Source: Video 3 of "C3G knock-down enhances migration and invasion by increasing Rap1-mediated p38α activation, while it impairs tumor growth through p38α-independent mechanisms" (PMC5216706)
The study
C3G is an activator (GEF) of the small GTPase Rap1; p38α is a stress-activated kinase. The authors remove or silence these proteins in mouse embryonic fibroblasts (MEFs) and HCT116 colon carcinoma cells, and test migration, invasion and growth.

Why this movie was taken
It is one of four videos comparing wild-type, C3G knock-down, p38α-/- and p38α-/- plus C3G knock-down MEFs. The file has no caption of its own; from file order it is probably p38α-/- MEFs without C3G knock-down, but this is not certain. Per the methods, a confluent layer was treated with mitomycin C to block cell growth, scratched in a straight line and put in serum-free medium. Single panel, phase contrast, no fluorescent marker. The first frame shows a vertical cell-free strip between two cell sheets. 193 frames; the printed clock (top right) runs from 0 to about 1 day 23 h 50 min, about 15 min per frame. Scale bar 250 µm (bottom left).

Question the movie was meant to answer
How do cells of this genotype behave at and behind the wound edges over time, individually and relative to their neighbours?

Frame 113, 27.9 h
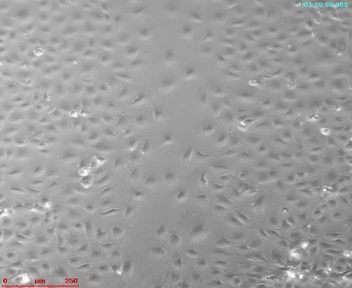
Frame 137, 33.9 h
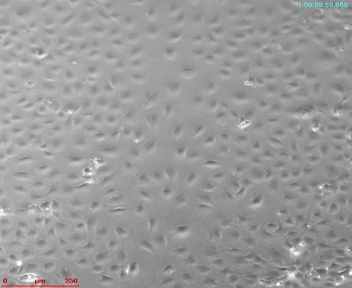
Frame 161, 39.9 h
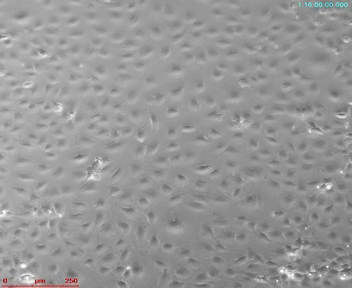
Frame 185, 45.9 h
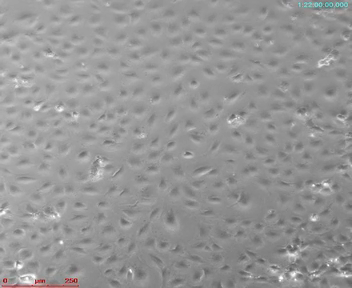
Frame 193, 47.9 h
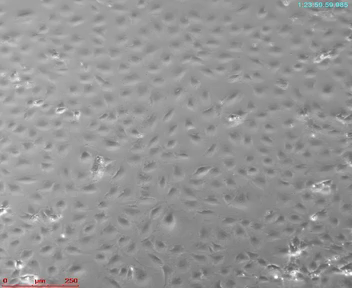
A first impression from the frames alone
A giant spread cell retracts into one bright mass within an hour. A very broad flat cell, visible by 36.9 h, has a thickened centre at about 42.4 h. By 43.6 h only an irregular bright mass remains, and it persists to the end with no daughter pair. Simultaneous loss of adhesion across so large a footprint is striking after hours of stable spreading. Mitotic catastrophe, failed mitotic entry or sudden death could each produce it. The vacated footprint is also a natural small wound, made after the main one has closed, so it could show whether settled neighbours can re-polarise.

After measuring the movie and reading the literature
Giant cell collapses; neighbours fill its hole
In a healed sheet of mouse fibroblasts, one huge flat cell shrank within half an hour to a small bright body, and the cells immediately around it, which had not been moving in, then moved steadily into the empty patch for about four hours.

This is one event, and two things cannot be tested in this file: how the cell failed (no DNA or caspase marker) and how its neighbours moved (no actin marker). With no matching wild-type event, nothing can be said about p38α.

What is seen is firm. A very broad flat cell, with a dark centre about four times the median, had probably been in the sheet since about 6-7 h. At frame 171 its centre thickens; at 172 its footprint is blank and a bright ring lies at the right edge; from 173 on an irregular bright body remains. That takes about 30 min. No spread daughters follow. Frames are neither shifted nor repeated.

Rapid rounding alone is ordinary: dividing cells in this movie do it too, then split. Here the split never comes. Failed mitosis and sudden interphase death fit about equally. The ring is no larger than ordinary round cells, so a detached giant plus another bright cell remains a minor rival. Two other flat giants persisted, so this is 1 of 3.

The reader's proposed check gave the useful result. With the body masked out, neighbours moved inward at 3.2 µm/h after the collapse; in all 82 earlier windows at that site the value was 0.1 or less (windows overlap). Around the two surviving giants there was no inflow in the same hours. Of 13 tracked nuclei within 140 µm, 12 moved inward faster afterwards. The change falls from +4.9 to +1.7 µm/h between 53 and 140 µm, with no far control as high; beyond that flow and tracking disagree, so the outer limit is open. Against a large inflow, nuclei counted within 120 µm did not rise: the nearest cells shifted and the rest held place. A small-cell death-like event may have had a weaker inflow.

So settled cells far behind the old front can move again when space opens. Vacated space is the likely cause; crawling is inferred.

The paper does not report it: text, Figure 1 and Supplementary Figures 1-2 stop at 8 h wounds. The nearest result opened is PMC3167843, where free space alone moves mainly edge cells of an epithelial sheet; PMC7810754 shows neighbours of dying MDCK cells advancing by lamellipodia. Only the fibroblast setting and the natural giant-cell gap are new: a new case of a known kind. Histone and caspase reporters, and single-cell laser ablation in wild-type and p38α-null sheets, would decide the rest.

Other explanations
(1) Sudden interphase death with contraction, about 0.40: for, irregular body after one ring frame and no split; against, mitosis-like thickening and ring. Not separable from (2) here.
(2) Mitotic entry or mitotic catastrophe, about 0.45: for, frames 170-172 look like ordinary rounding; against, distorted after one round frame, no chromatin view, and the long mitotic arrest of PMC3154265 is not seen.
(3) Giant detached and drifted off and the body is another cell, about 0.12: for, the centre moves about 20 px (65 µm) in one interval, a small bright object lay at the right edge before, the ring is ordinary in size; against, it lies in the footprint, has fine processes in 173-175, no second floating body seen. The inflow finding would survive this.
(4) Giant still spread beneath: about 0.02.
(5) Neighbours pulled by a contracting tether, about 0.1 as main cause: inflow lasts about 4 h on all sides while the body is nearly still; an early pull at 169-172 cannot be excluded.
(6) Drift or main-wound closure, rejected: shift at most 0.2 px, far controls near zero, no such inflow at the site earlier.
(7) Chance local convergence: about 0.03; 0 of 263 far control centres as high in the inner ring, though these overlap.

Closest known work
NEAREST: PMC3167843 (opened): trypsin-cleared space without abrasion; free space alone induces movement, mostly limited to the leading edge. Same: space suffices, local response. Differs: epithelium, long straight edge, first a retraction, which is not resolvable here.
PMC7810754 (opened): neighbours of a dying MDCK cell extend lamellipodia and move to the extrusion site, for natural and laser-induced death; cites crawling-led extrusion at low packing. Same: single-cell loss then inward movement. Differs: epithelium, dense sheet, small cell.
PMC3053312 (opened): crawling closes round MDCK wounds; cites about 100 µm wounds closing in about 10 h.
PMC4510701, PMC12527913 (opened): crawling and purse string by edge curvature.
PMC5374163 (opened): toxin-induced giant cells, necrosis-like death. PMC3154265 (opened): mitotic death after about 12.5 h arrest.
LEFT AS NEW: only the setting, a natural one-giant-cell gap in a settled fibroblast sheet, and the measured speed and reach for one event.

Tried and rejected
Splice, repeat or drift artefact: rejected. Giant remaining beneath: rejected. Surviving giants as control, same window: (333,92) -1.4 to -0.5 µm/h, (176,222) 0.4 to 0.4; both persist, so collapse is not the usual fate. Other bright-body events: small-cell death-like -0.8 to +1.5 µm/h (so a weaker inflow may follow it, n 1); mitoses +2.4 to -0.2 and -0.1 to -2.5 (n 2). My first statement that inflow stops at 120-150 µm was too sharp: flow change in the 140-183 µm ring is still +1.4, with 2 of 235 controls as high, though tracking shows none there. Rim recoil at 171-172: not resolvable. Search in other movies: uninformative.

